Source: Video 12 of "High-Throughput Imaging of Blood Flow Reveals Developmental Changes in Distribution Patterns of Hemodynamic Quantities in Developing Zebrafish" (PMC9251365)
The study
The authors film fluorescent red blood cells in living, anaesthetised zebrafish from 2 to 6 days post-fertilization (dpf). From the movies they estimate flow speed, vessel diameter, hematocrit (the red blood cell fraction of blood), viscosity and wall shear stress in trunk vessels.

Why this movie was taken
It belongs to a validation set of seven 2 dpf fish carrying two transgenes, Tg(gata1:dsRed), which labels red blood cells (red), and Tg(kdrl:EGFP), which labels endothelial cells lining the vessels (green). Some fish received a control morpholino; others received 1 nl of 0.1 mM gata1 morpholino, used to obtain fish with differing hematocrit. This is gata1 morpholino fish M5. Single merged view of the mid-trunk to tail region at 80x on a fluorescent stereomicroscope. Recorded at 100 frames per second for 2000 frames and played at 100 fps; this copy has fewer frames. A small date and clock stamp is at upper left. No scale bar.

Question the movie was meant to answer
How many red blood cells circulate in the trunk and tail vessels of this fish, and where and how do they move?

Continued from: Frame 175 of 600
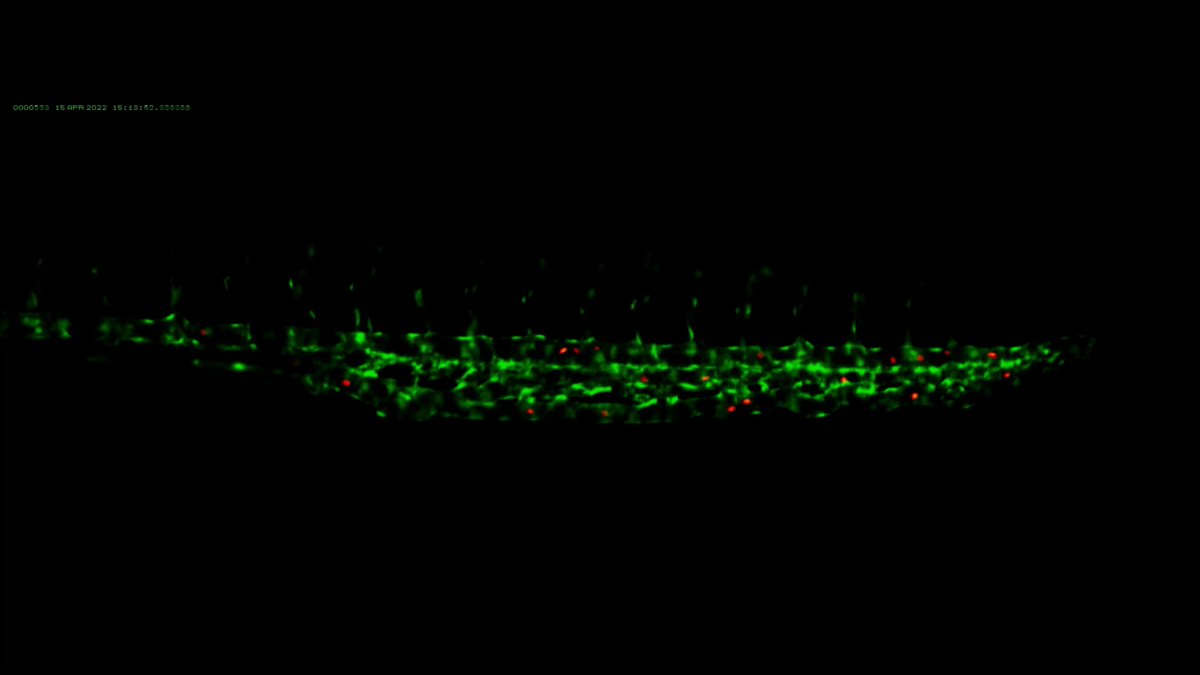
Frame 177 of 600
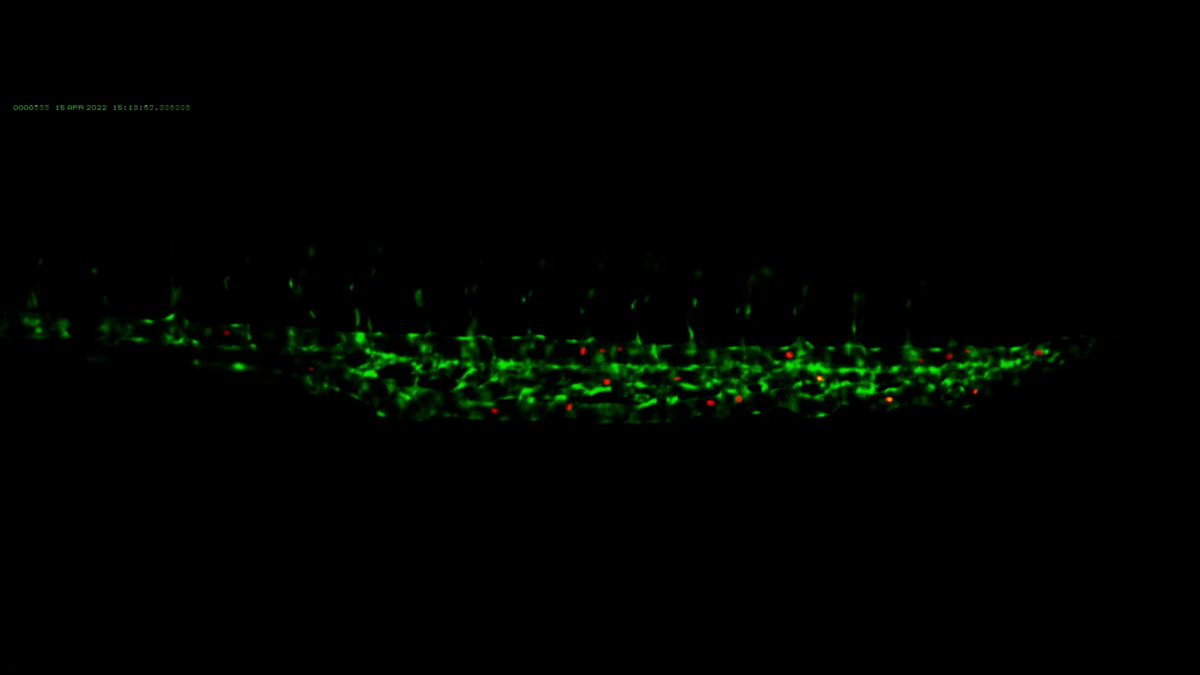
The arterial pulse is fading again, probably in diastole: erythrocytes from the trunk to the mid-caudal artery shorten their tailward steps by roughly 10 to 20%, while distal cells hold or slow only slightly. Most plexus erythrocytes keep returning headward nearly steadily, several now clearly faster than the proximal arterial cells, consistent with a damped, delayed venous pulse.

At the arterial end, the overlapping pair separates into two erythrocytes that cover about twice the distance of the cells behind, then brake sharply and overlap again, probably where the lumen turns into the plexus. Upstream, a midstream erythrocyte gains on a slower one near the dorsal wall.

The ventral plexus pair reported as bunching now separates: the trailing cell nearly stalls while its leader moves on, so their approach was transient. Another erythrocyte leaves the plexus headward and dims, probably passing deeper into the main vein toward the heart. About 20 cells remain visible, none ascending an intersegmental vessel.

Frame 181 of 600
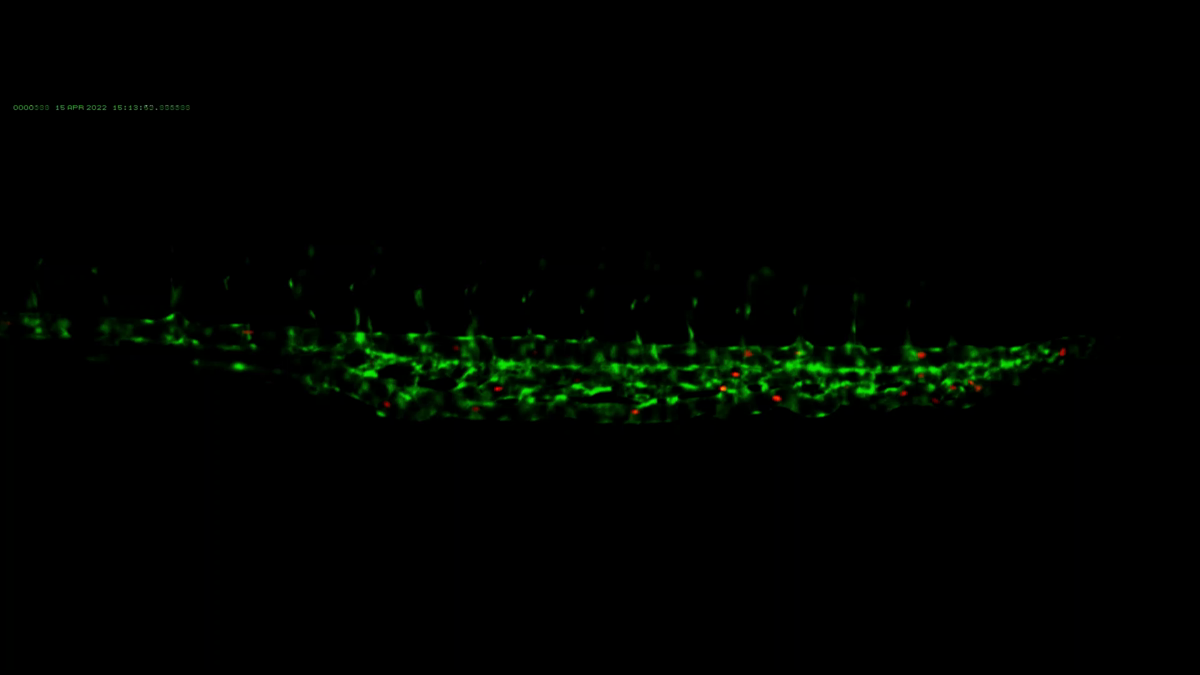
The next heartbeat ends the diastolic fade. Arterial erythrocytes first cover their shortest step, then lengthen each one: roughly five- to sevenfold overall in the mid-caudal artery, a little less farther back, where the first jump is also smaller, again suggesting a wave that weakens or arrives later distally. The previous low point came ten frames earlier, so if sampling is even the heart is beating about three times a second.

Plexus erythrocytes barely quicken at first, then roughly double their headward step in the last frame, ending about threefold above their minimum. The venous surge therefore lags the arterial one by about 0.07 s and is smaller, though less damped than I suggested earlier from shorter intervals.

The nearly stalled ventral erythrocyte edges dorsally, then resumes headward as this pulse arrives, so it was held in slow flow, perhaps at a channel junction, not lodged. A dsRed cell overlaps an intersegmental base but continues tailward. About 20 remain visible.

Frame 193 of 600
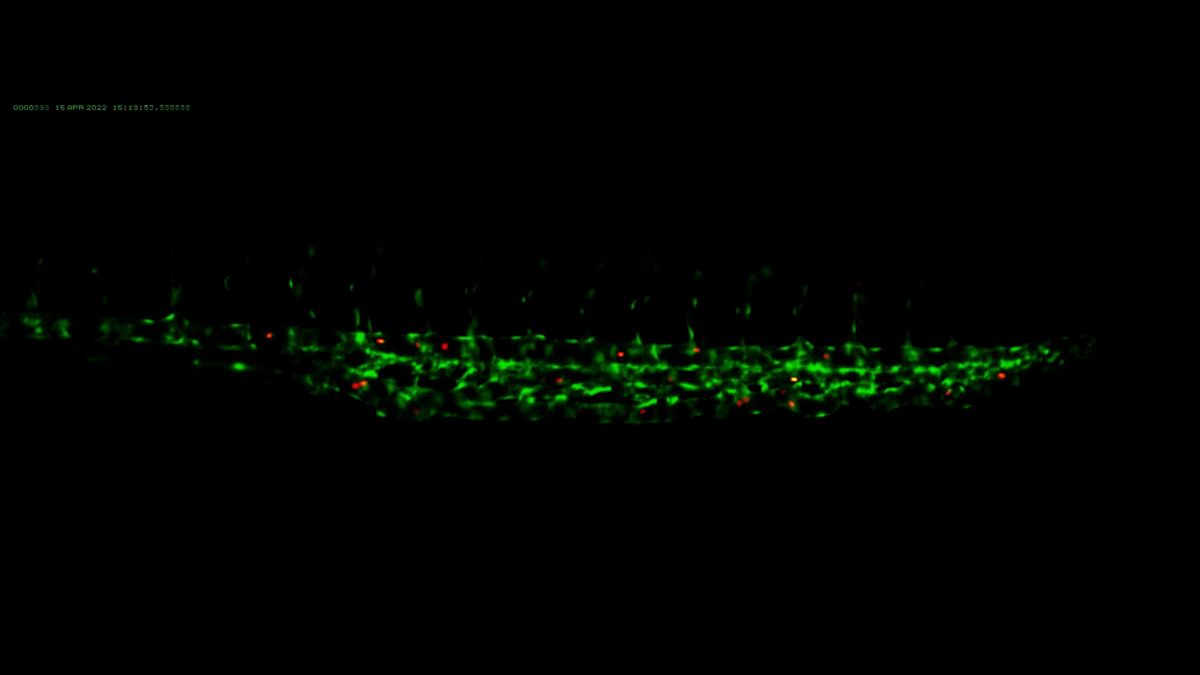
An intersegmental vessel receives an erythrocyte from the artery here, the first ascent seen. A dsRed cell trails a midstream neighbour along the caudal artery's dorsal wall, reaches an intersegmental base as the next beat begins, then leaves the artery and climbs the whole vessel in about 0.13 s. Its first step up is more than twice as long as the later ones, so the systolic surge probably carries it in. The cell is dim once inside, but its positions form one continuous track. Near-wall cells would be the likeliest to be drawn into a dorsal branch. The vessel next to it on the tail side carried a cell downward earlier, so both arterial and venous limbs of the dorsal route are now in evidence; their rarity probably reflects scarce cells.

Arterial cells slow, then surge again at roughly the expected ten-frame period, supporting about three beats per second. At the tail tip, an erythrocyte curves ventrally and returns headward into the plexus, strengthening the evidence for the arterial-to-venous turn. Several new cells enter the proximal artery as distal ones thin out, so supply still comes in groups.

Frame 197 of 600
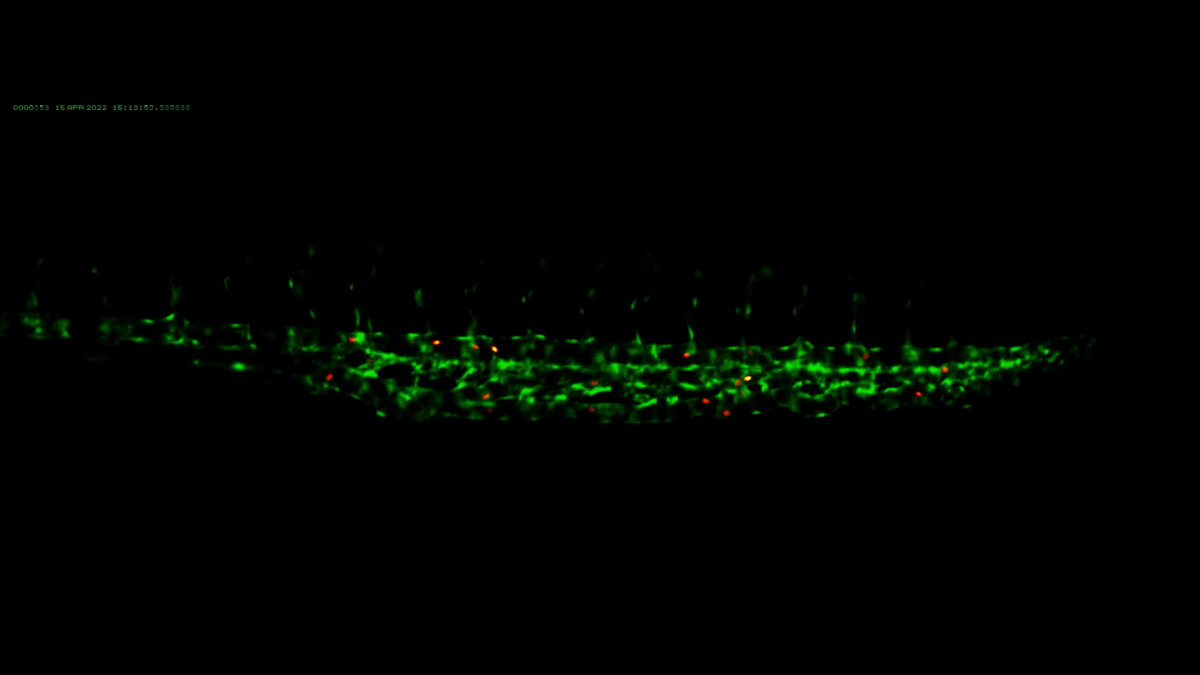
The last heartbeat's surge is running down in the artery and the plexus together. In the proximal caudal artery, three successive erythrocytes shorten their tailward steps by about 40% overall, while a trunk cell behind them slows less. Plexus erythrocytes returning headward lose a similar share of their speed, about 40% for most of those that can be followed, although some in the ventral plexus slow by only about a third. Venous return is thus pulsatile and falls with the artery once both are past their peaks; its damping shows in the size of the swing. One step looks longer in several cells because it spans more time in this copy, not because of a second beat.

Of the three, the middle erythrocyte gains on its leader, which runs nearer the ventral wall, again bunching cells without adhesion. An overlapping pair separates as it leaves the plexus headward, then dims and disappears, probably into deeper vein.

The trunk erythrocyte reaches an intersegmental base but does not ascend. Dorsally, the cell that climbed in the last interval is still faintly visible, turning headward along the dorsal longitudinal vessel, which confirms that its vessel opens there. About 20 cells stay visible.

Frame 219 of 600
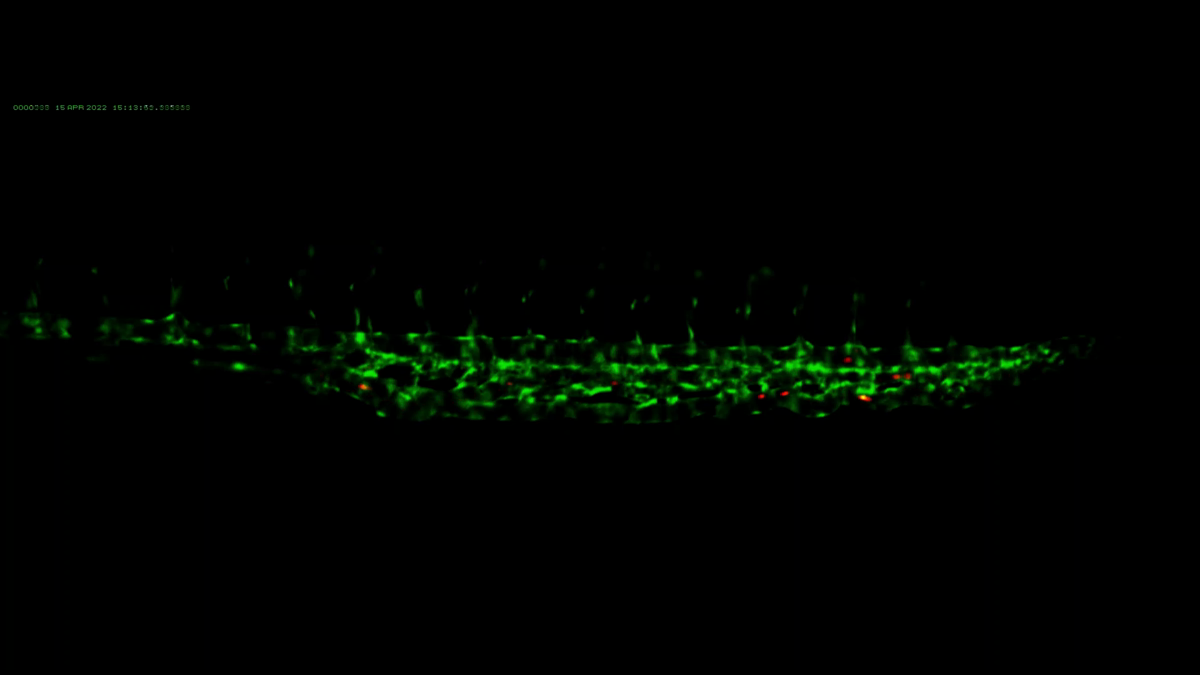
A loose group of erythrocytes completes the tail circuit over about 0.7 s, and the heart sends little behind it, so a second lull begins. Early dsRed cells line the proximal and middle caudal artery; they then bunch distally and gather at the tail end, and by the last frame most bright cells lie in the distal and ventral plexus heading back. One erythrocyte, probably the one entering from the trunk, is left alone in the mid-distal artery. About nine are discernible, down from nearly 20, which supports a patchy cell supply while flow continues.

The erythrocyte that climbed an intersegmental vessel now completes a dorsal side circuit. It travels headward along the dorsal longitudinal vessel, passes over the next intersegmental vessel, rounds the arch into the one beyond and descends it in about 0.1 s; a cell then appears in the dorsal plexus directly below, probably the same one. The whole detour from artery to plexus takes about 0.7 s, or two heartbeats. The first vessel therefore works as an artery and the second as a vein, a mixed pattern known from other zebrafish, whose intersegmental vessels become either arteries or veins (PMC6294260).

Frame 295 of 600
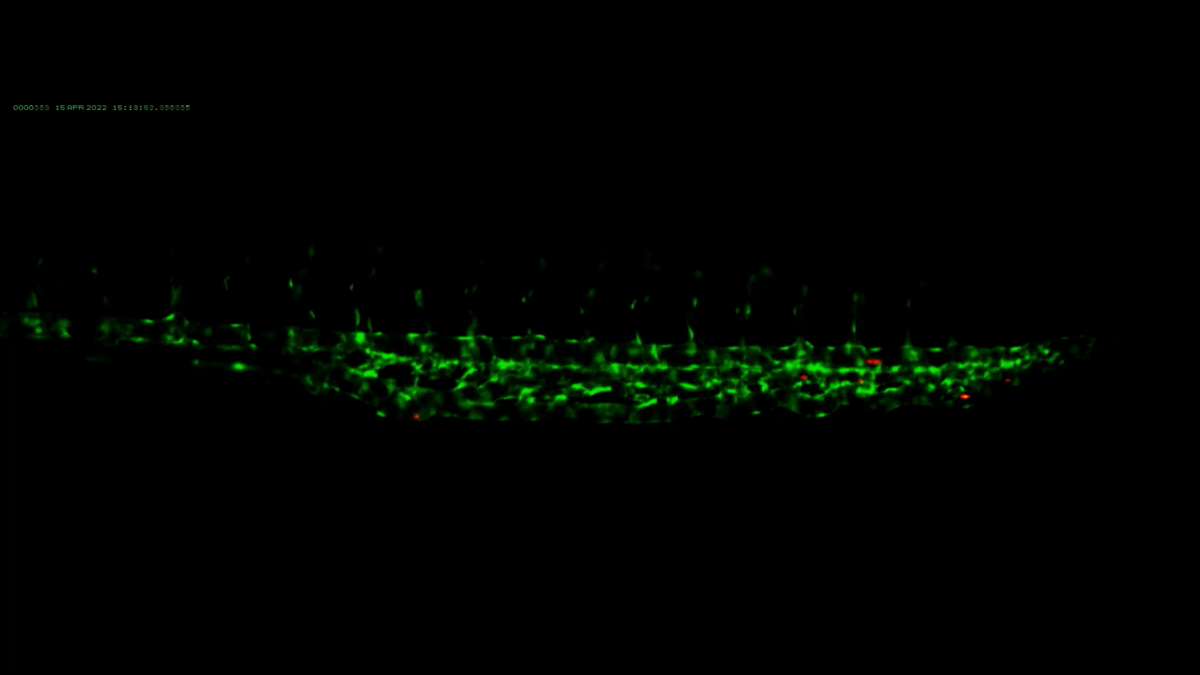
The fish now shows how sparse its erythrocyte supply is: the lull reported last time persists for about 2.5 s, because the heart delivers cells only in ones and twos. Visible dsRed cells drop from about nine to roughly four midway, the brightest in the distal artery, and then recover only to about seven to nine. Single cells keep appearing in the trunk and proximal artery and then farther tailward, so flow continues.

Along the ventral plexus, probably one erythrocyte returns headward in two nearly equal steps, each spanning more than a heartbeat, so beat-averaged venous return is steady. Likely arterial tracks cover about 1.2 to 1.8 times as much distance over the same time. The long arterial signal at the end is probably two overlapping cells or motion blur.

No dsRed cell travels through an intersegmental vessel, as expected for a side route used rarely when so few cells pass its entrance. The endothelium is unchanged. Counts so far span about 2 to 20, making brief hematocrit estimates unreliable.

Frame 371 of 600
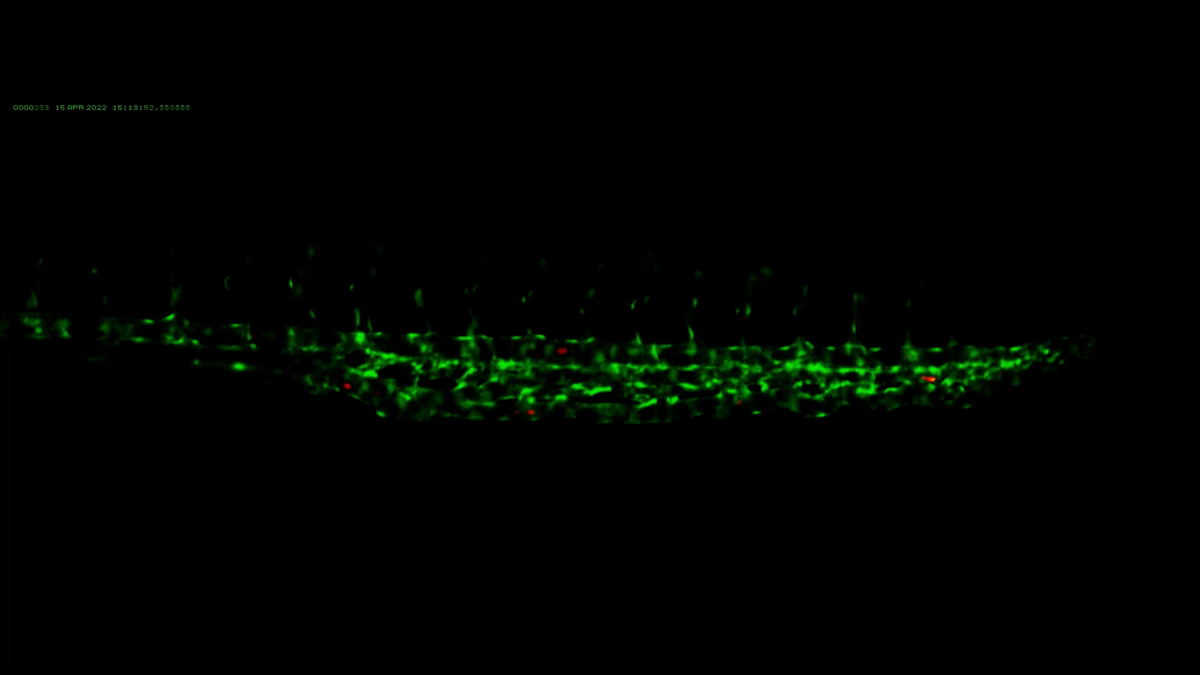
The heart keeps feeding the tail erythrocytes only in ones and twos, so the sparse phase reported last time now extends to about 5 s, if sampling is even. Visible dsRed cells number roughly five to seven, rise to eight or nine when a pair enters the trunk artery and others reach the distal tail, then fall to about four. That small pulse of cells is nothing like the earlier refill to 20, so I should stop calling this a brief lull: sparse traffic occupies as much of the movie as the crowded groups. Mixing in the heart and unequal vascular paths probably disperse those groups.

At the tail tip, an erythrocyte probably rounds the loop, shifting ventrally with little headward progress before returning through the distal plexus. In the ventral plexus, two likely tracks move headward over similar distances, one reaching the plexus's trunk end, so venous outflow persists.

A signal at one intersegmental base shows no ascent. The endothelium is unchanged, and no cell appears lodged.

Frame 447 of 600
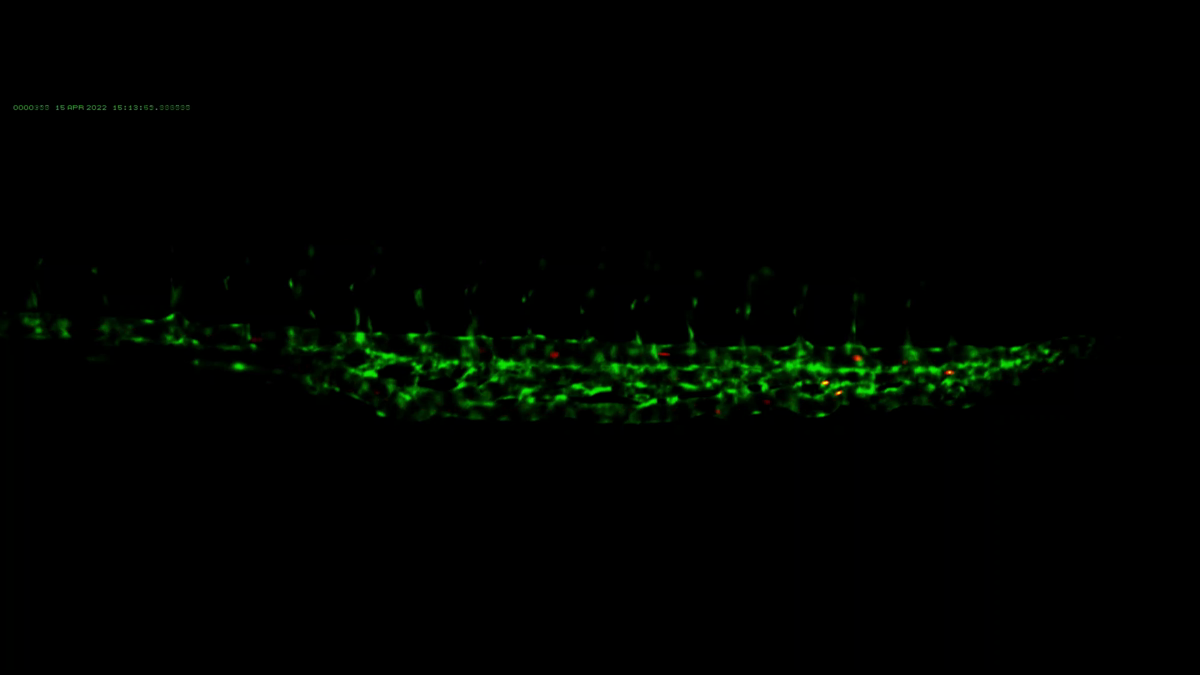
The heart is returning more erythrocytes to the tail: visible dsRed cells climb from about six to roughly 13, briefly 15, then settle near ten, over roughly 2.5 s. Traffic thus reaches an intermediate level, without repeating the refill to nearly 20. Late on, new cells enter the trunk artery while two or three others gather at the tail tip. By the end, more cells lie in the distal plexus, consistent with continued arterial-to-venous turning.

One likely arterial track advances tailward over two similar intervals, and a likely ventral plexus cell returns headward at a comparable average speed. In the mid-plexus, an erythrocyte creeps along a short segment for about 0.3 s and then speeds off headward. Erythrocytes slowed at much the same place earlier in the movie, so this is probably a channel bend or junction with slow flow rather than a cell lodging there.

An erythrocyte at an intersegmental base shows no ascent. The endothelium is unchanged.

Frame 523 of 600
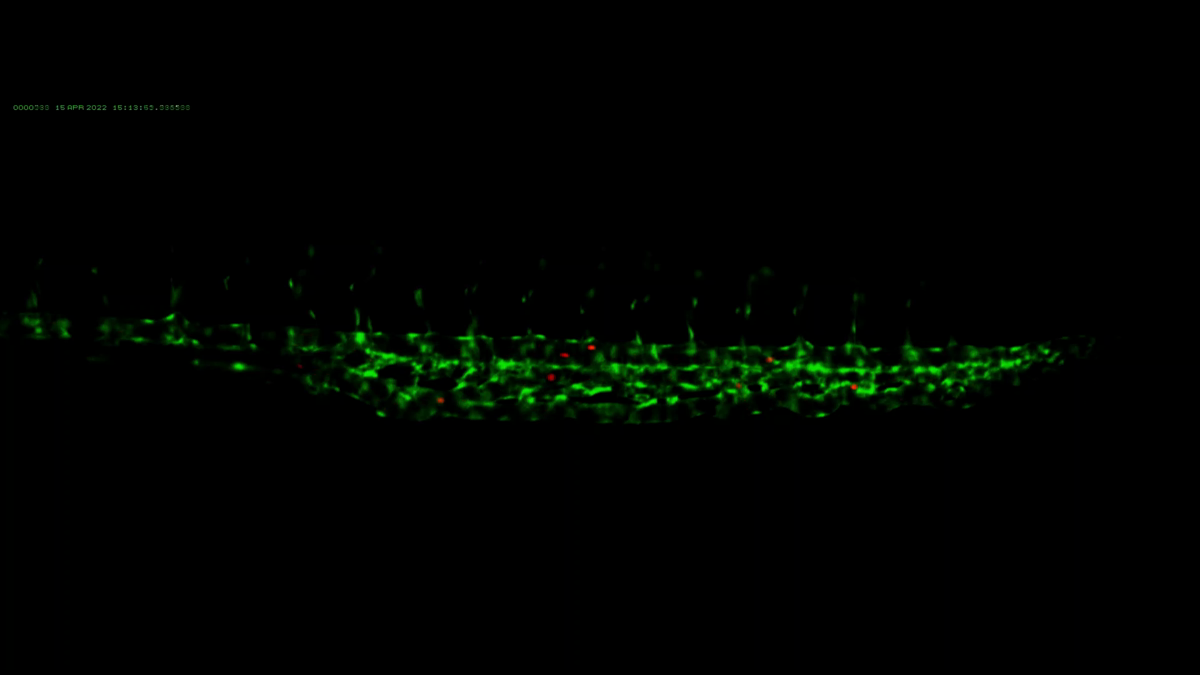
The heart keeps traffic at an intermediate level rather than building another dense group. Visible dsRed cells rise from about ten to twelve as a pair enters the trunk artery, then fall to seven or eight over a total of roughly 2.5 s. A probable arterial pair advances from proximal to mid-caudal artery as its spacing widens, consistent with unequal streamlines dispersing groups.

At the tail end, one erythrocyte probably makes the turn from artery to vein: it shifts ventrally with little headward progress, then moves about twice as far headward per interval through the distal plexus. Slower travel at the bend fits a tight turn or a widening, shared bed. Ahead, two plexus cells probably move headward together, covering a distance close to that of the arterial pair in similar time, so venous return is brisk.

Erythrocytes pass intersegmental bases without visible ascent, so that route stays minor: the artery-to-plexus loop carries nearly all the cells. The endothelium is unchanged.

